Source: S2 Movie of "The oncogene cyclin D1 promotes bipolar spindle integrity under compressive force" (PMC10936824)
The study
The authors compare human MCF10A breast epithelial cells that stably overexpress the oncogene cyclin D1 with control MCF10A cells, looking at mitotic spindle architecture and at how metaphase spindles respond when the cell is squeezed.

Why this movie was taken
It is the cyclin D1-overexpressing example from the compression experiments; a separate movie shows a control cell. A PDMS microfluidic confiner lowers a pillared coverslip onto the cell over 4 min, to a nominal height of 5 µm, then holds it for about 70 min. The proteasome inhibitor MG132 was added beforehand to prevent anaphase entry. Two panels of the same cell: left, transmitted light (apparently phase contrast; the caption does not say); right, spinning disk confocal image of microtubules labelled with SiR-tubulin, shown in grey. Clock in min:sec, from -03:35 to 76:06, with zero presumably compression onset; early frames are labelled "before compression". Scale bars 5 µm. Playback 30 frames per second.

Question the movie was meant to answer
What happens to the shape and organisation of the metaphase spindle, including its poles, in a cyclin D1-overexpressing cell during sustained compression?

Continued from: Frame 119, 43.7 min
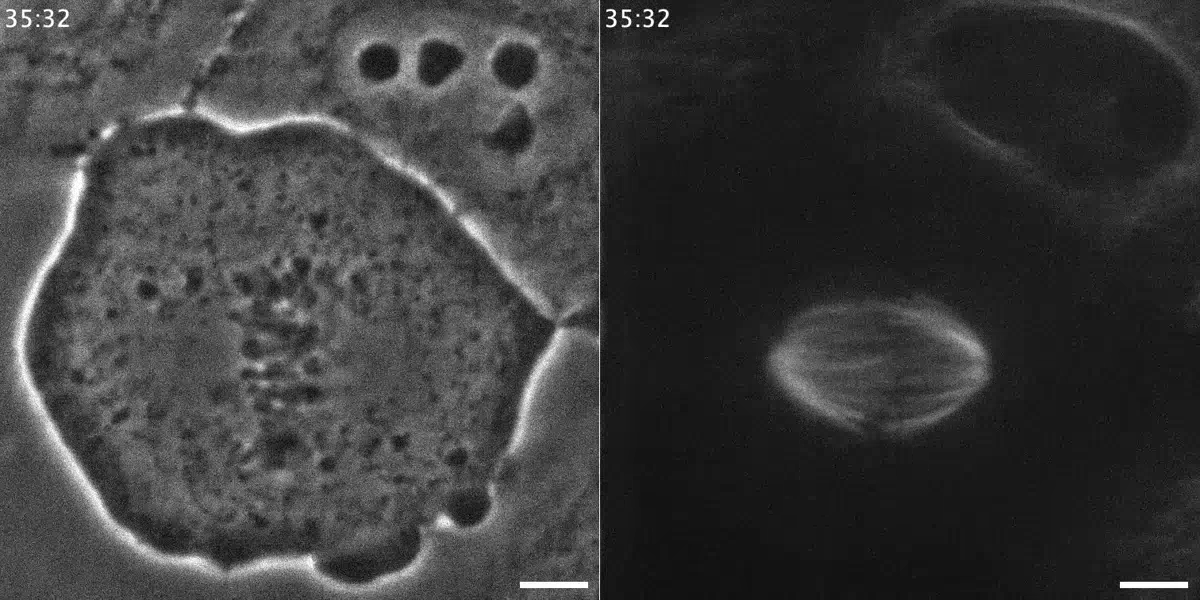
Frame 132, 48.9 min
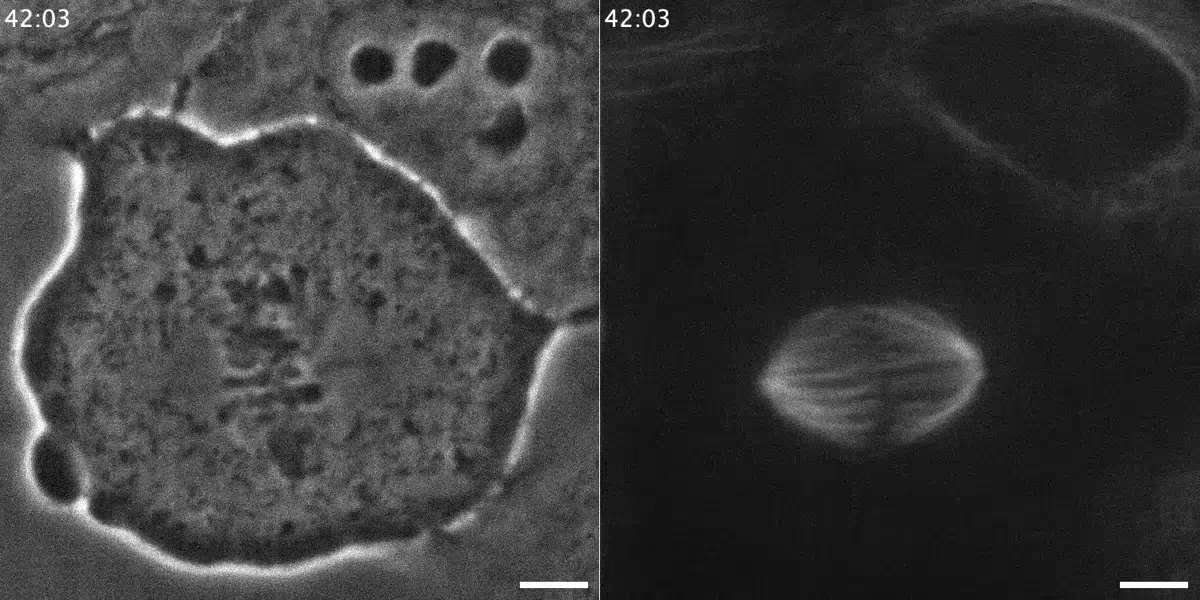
The spindle turns, and its two poles trade focus again, still bipolar after more than 30 min of load. SiR-tubulin shows the pole nearer the interphase neighbour ending in two bundles on a flat face at 36:01–36:31, drawn together by 37:02–39:02, then broad again from 39:33. The opposite pole stays a rounded cap until about 38:02, then draws to a point by 40:02 as the spindle swings about 8° in plane. Length holds near 17 µm and width near 10.5 µm. Minus-end gathering probably still works at each pole in turn, though a tilt raising one pole and lowering the other would look the same; no extra pole is visible.

Chromosomes persist as bars at mid-spindle. A dense body at one plate end matches a microtubule-poor notch at the spindle's edge, so it is probably a peripheral chromosome or cluster. The granules near the opposite end scatter and shift between frames, which favours organelles over the escaping chromosomes I raised earlier.

The lower-flank blebs give way to others within a minute or so. From 39:33 blebs occupy three nearby sites on the free edge, so attachment may be locally weak there. A shallow dip, about 1 µm deep, forms in the edge facing the neighbour.

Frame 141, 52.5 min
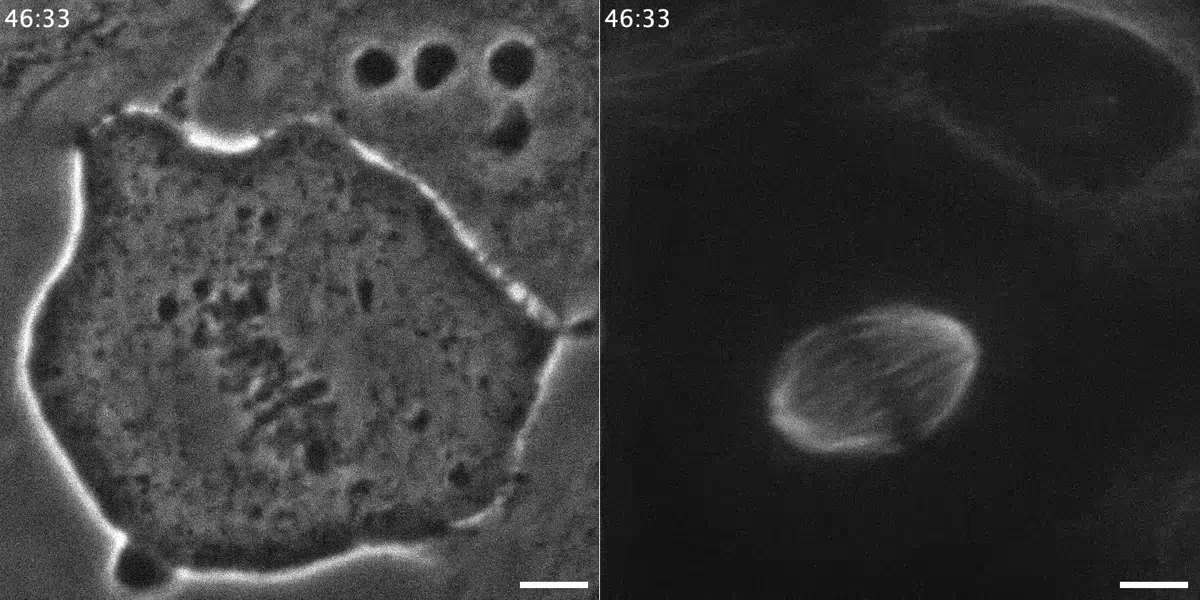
The spindle turns as a unit while its far pole loses the point it had just regained, so the tightening in my last note was transient. SiR-tubulin shows the pole farther from the interphase neighbour still tapered at 43:33, blunter from 44:33 and a broad face by 46:33; the other pole is wide throughout, so both ends are now broad. Length eases from about 17 to 16.5 µm and no separate pole is visible. Minus-end gathering may be weakening, but the inner fibres go on dimming as the outline brightens, so a change of focal plane could contribute.

The axis swings roughly 16° in plane, and the chromosome plate tilts with it, so the rotation is real and the chromosomes probably stay attached. The dense body and microtubule-poor notch move together, supporting a peripheral chromosome there. Uneven astral pulling or cytoplasmic flow could drive the turn.

The large free-edge bleb retracts by 43:03. Another appears beside the neighbour at 44:02 and is gone by 45:33, before one inflates at the lower free edge, where a small lobe had persisted. The dip in the edge facing the neighbour deepens to about 2 µm.

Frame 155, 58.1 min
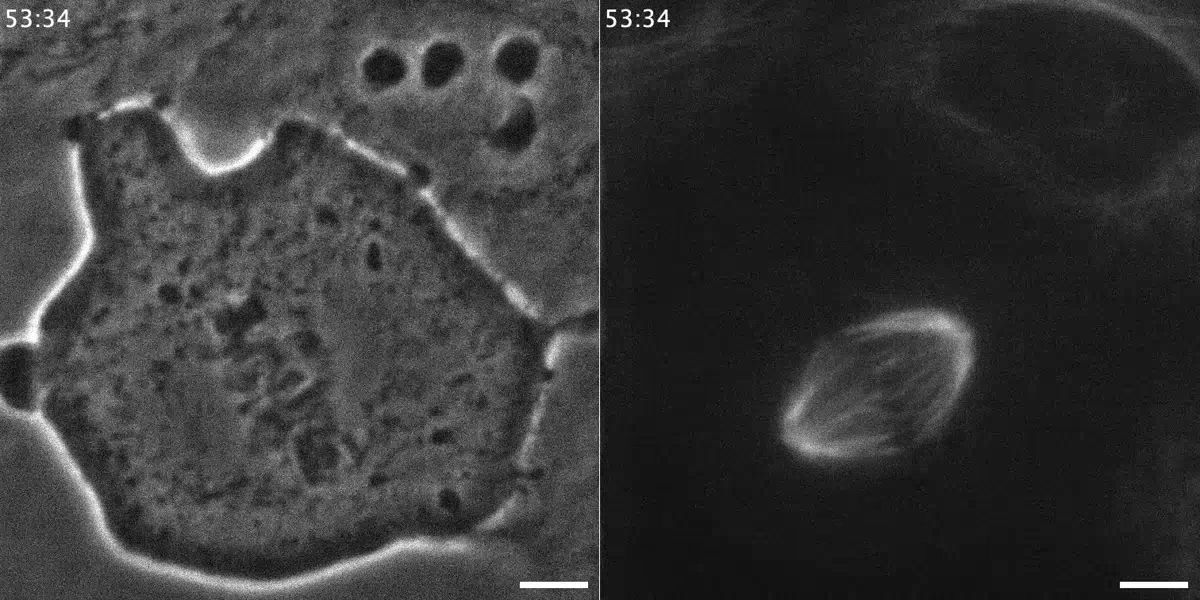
The spindle keeps turning and regathers its far pole, while the pole nearer the interphase neighbour stays broad. SiR-tubulin shows the far pole tapering from 49:03 to a bright corner by 53:34. Minus-end gathering there probably still works, so its loss of focus was reversible again. The near pole ends along a blunt face, with no separate extra pole visible. The axis swings about another 10–12°, at roughly constant length and slightly reduced width.

Inner bundles, straight and parallel at 46:33, look sparser and curved by 53:34, as the orderly chromosome bars become loops and irregular bodies. Kinetochore fibres may be losing tension or bending; a focal shift could contribute. A compact clump persists at one plate end, but nothing segregates.

The edge sinks deeper between two fixed corners facing the neighbour, probably through contraction between adhesions or pushing by the neighbour. Blebs still come and go within a minute or two: paired lobes on the lower edge broaden and vanish by 51:03, then others erupt on the free flank.

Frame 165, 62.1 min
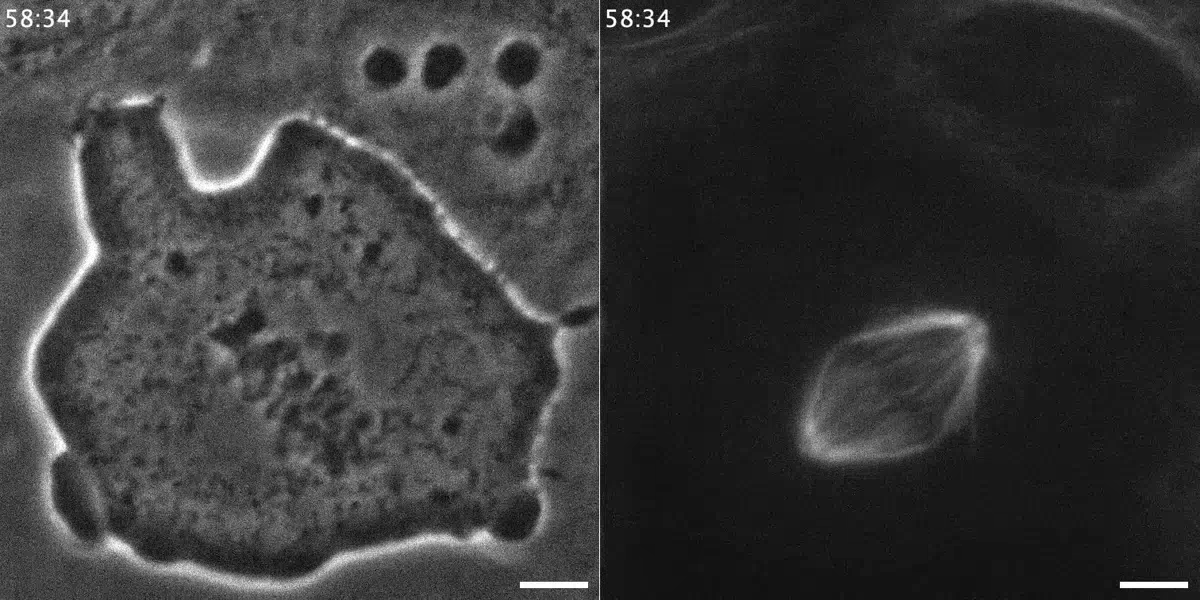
The spindle gathers both poles for a few minutes. SiR-tubulin shows the pole nearer the interphase neighbour narrowing from a blunt face at 53:34 to a bright corner by 57:34, while the opposite pole also tightens from 54:34 to 57:34 and only begins to round at 58:34. Because both sharpen together, a simple seesaw tilt explains this poorly; minus-end gathering probably still works at both poles, though a shift of the whole spindle into focus could contribute. Length stays near 16.5–17 µm. A faint fibre flares outward at 58:34 from the flank of the near half, close to the equator and well away from the pole tip, so it is no separate pole.

Inner fibres look straighter by 57:34 and the chromosome loops resolve into compact bars, weakening my suggestion of lasting tension loss. The clump stays at its plate end and nothing segregates.

The indentation facing the neighbour deepens by about another 1 µm. The free-flank bleb retracts by 55:04, another occupies nearly the same site from 55:34 and is gone by 56:34, so attachment there is probably weak. Blebs also erupt near the neighbour-facing corner and on the lower edge, so pressure persists.

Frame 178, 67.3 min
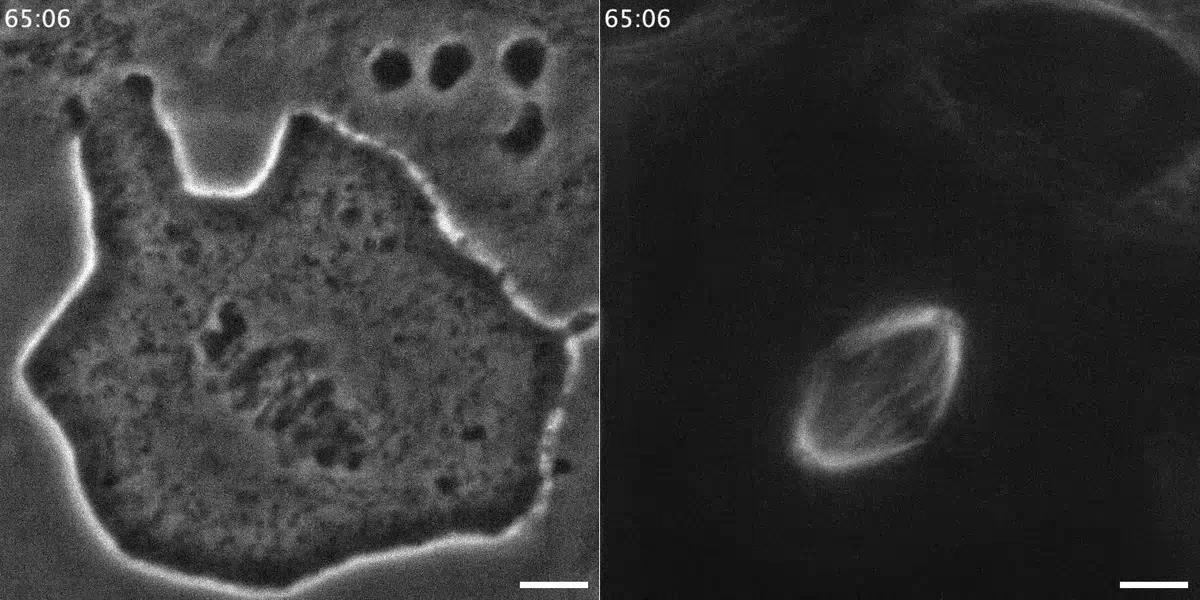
The spindle turns again while neither pole stays tightly gathered, and cortical blebbing falls quiet. SiR-tubulin shows the axis rotating about 8° as length eases to about 16–16.5 µm. The pole nearer the interphase neighbour keeps its bright corner to about 61:35, then broadens into a short face by 65:06, while the opposite pole stays rounded. With both ends now broad, a simple seesaw tilt explains this less well; weaker minus-end gathering is plausible, but a whole-spindle focal shift could contribute. Several bundles splay from the near half's flank at 59:04–59:34, one reaching past the equator, and fold back after about 60:34; they were probably peripheral or astral fibres and not the start of another pole.

Chromosome bars stay at mid-spindle and line up more neatly along the axis, suggesting kinetochore attachment persists. The clump changes shape at its plate end without leaving.

Both lower blebs retract by 60:34, and no large ones follow; only small lobes mark the tip of the arm beside the indentation, which deepens to about 6 µm. Membrane–cortex attachment may be holding better, though earlier lulls reversed.

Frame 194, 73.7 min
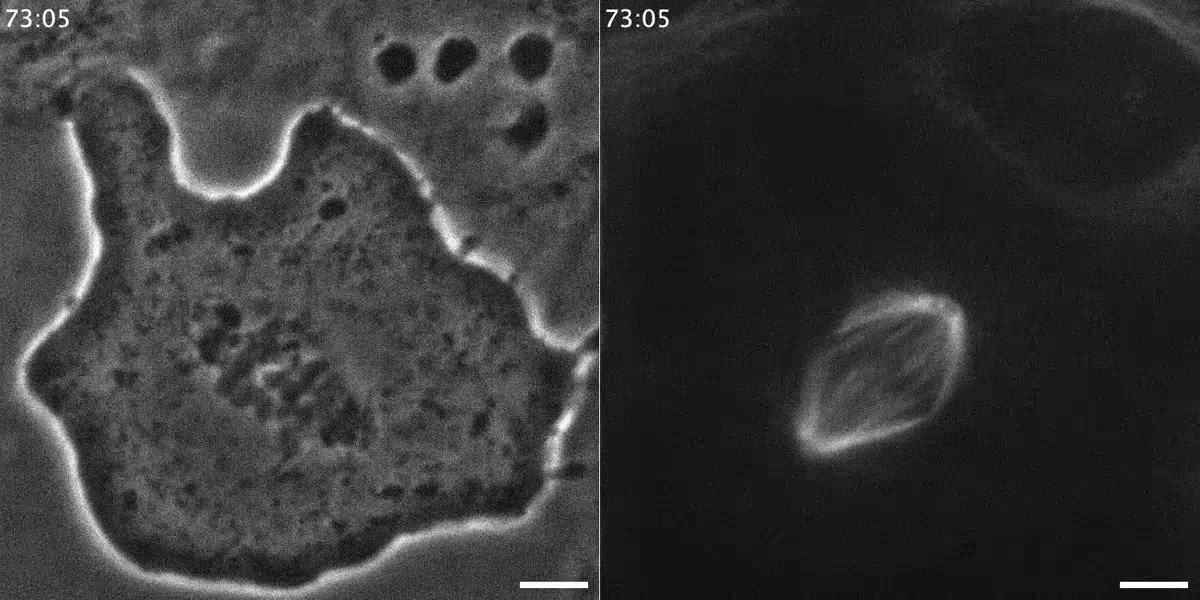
The poles regain some focus, so their joint broadening was not progressive failure. SiR-tubulin shows the pole farther from the interphase neighbour rounded at 65:06, narrower around 67:36, briefly blunter, then drawn to a bright corner by 73:05. The near pole sharpens around 69:05–70:35, then ends on a short face again, where two bright bundle ends lie about 3 µm apart with a dimmer gap and a small spot between them. Their spacing is already about this at 67:05 and does not grow. Such ends could be separate fibre groups around centrioles, or a loosened pole; without a centrosome marker, and with no widening, this is not a split. Minus-end gathering probably continues, though focal rocking still fits. Length holds near 16 µm with little rotation.

The clump at one plate end loosens into rounded bodies and loops by 66:35–69:05, then lies against the bars again by 70:35. It probably reorients without detaching, and nothing segregates.

The cortical lull ends: single blebs appear on the free flank at 68:35, the lower edge at 69:36 and a neighbour-facing corner at 71:36, each shrinking or gone within about 90 s. Pressure evidently persists, with repair still fast.

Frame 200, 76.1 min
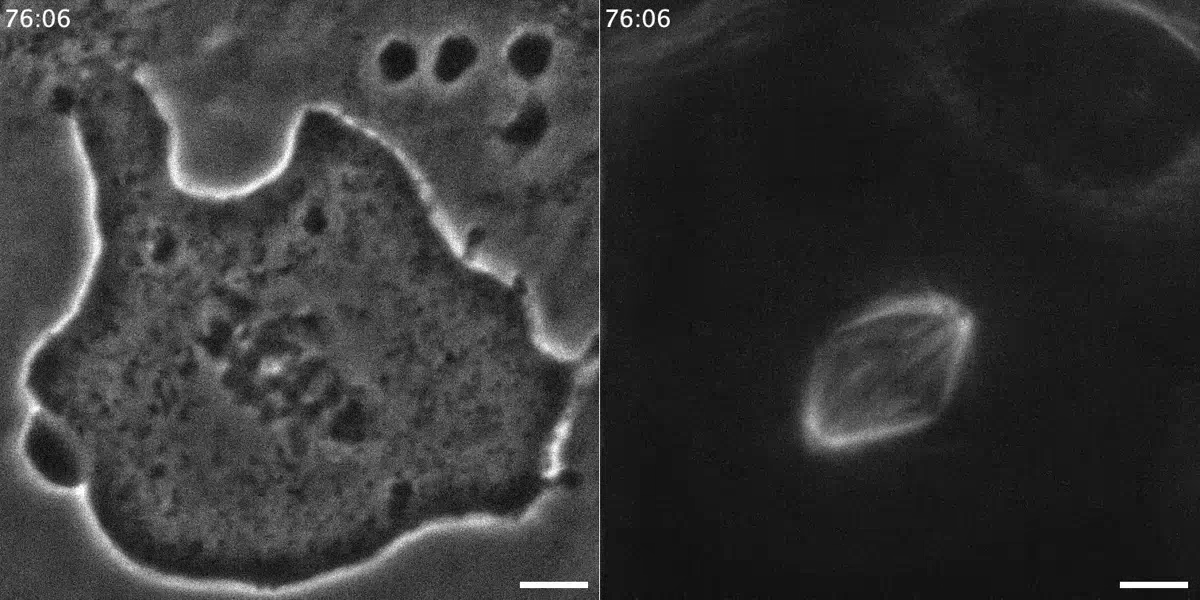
The spindle ends the recording bipolar, with no pole split. SiR-tubulin shows the pole nearer the interphase neighbour still broad, one of its two bundle ends drawing out to a bright corner from 74:36 and the other fading to a shoulder beside it. The ends remain about 3 µm apart, so they have not become separate poles. The far pole keeps its bright corner, and length holds at about 16 µm. Minus-end gathering probably still works unevenly, though tilt could again explain the difference between the poles.

The chromosome clump rearranges, one body becoming a short bar by 75:06, but nothing segregates, consistent with the MG132 block.

The cortex looks quiet until a bleb of about 4 × 6 µm erupts on the free flank within the last 30 s, so pressure and local detachment persist.

After more than 70 min of load, this cyclin D1-overexpressing cell has a wider, repeatedly blunted spindle without a clear pole split. Whether cyclin D1 provides that robustness requires comparison with control cells.

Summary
This metaphase cell keeps a bipolar spindle, probably by balancing microtubule sliding and turnover against minus-end gathering at each pole, while its cortex resists pressure. MG132 prevents anaphase, and nothing segregates. At -03:35 the cell is round, with a focused spindle about 12–13 × 8 µm. The descent goes unseen. By 06:27 the cell is flat and blebbing, and its spindle measures about 17.5 × 10.5 µm. Most spindle spreading is therefore early, with passive flattening and microtubule growth or sliding both possible. The cell's footprint still grows about 15% by 12:28 and some 20% by 29 min. The spindle stays near 17.5 µm long until about 21:30, is about 17 µm by 25 min and about 16 µm from 66 min to the end, a loss of roughly 10%. Either pole can blunt and regain a point within minutes, which suggests that gathering continues unevenly, although tilt can mimic this. Later the spindle rotates. Blebs keep inflating and retracting to the end, so pressure persists while membrane–cortex repair keeps pace.

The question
The movie answers this partly. Under compression the spindle becomes longer and wider (-03:35 versus 06:27), then slowly shortens without returning to its starting size. It stays bipolar to 76:06. Its poles broaden repeatedly, clearly at 22:59, 46:33 and 65:06, and refocus at 31:01, 57:34 and 73:05. Late in the movie the pole nearer the neighbour ends in two bright bundles about 3 µm apart, but that spacing stays stable from 67 to 76 min, so I see no split or fragmentation. In other work, confinement under a low roof often splits poles (PMC7423972). The companion control movie, with a similar time course, shows this: by 35 min a bright point at one pole lies 2–3 µm from the neighbouring bundle, and by 75:27 the two are about 9 µm apart with a cleft between them, making three poles. The control cell compressed to 4 µm without MG132 also splits a pole, by about 52 min, and enters a three-way anaphase. The contrast fits a sturdier spindle under cyclin D1 overexpression, but it is one cell against two, with one focal view, no centrosome marker and the descent missing. Many cells are needed.

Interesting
The spindle rotates a net 40–45° between 31:01 and 76:06, with its chromosome plate turning too. The rotation is certain, its cause is not. As the cell edge becomes angular, astral pulling may follow new cortical cues. Imaging LGN/NuMA and inhibiting dynein, with adhesions labelled, would test this.

The spindle's interior dims by about a quarter while its outline brightens, gradually from about 15 to 49 min and then steadily. Opposite changes rule out bleaching alone. Fibres may gather at the edge or slacken inside, or the inner ones may leave focus. The control spindle becomes similarly rim-bright by about 20 min, so this is probably a response to flattening and is not specific to cyclin D1. Z-stacks with DNA and kinetochore labels, plus uncompressed MG132 cells, would separate these.

The edge facing the neighbour sinks between two corners, from less than 1 µm at 36 min to about 4 µm at 53:34 and 6.5 µm by 68 min, then stops. The indentation is clear. It may reflect contraction between retained adhesions or pushing by the neighbour. E-cadherin and myosin imaging, or laser cutting at a corner, would distinguish them.

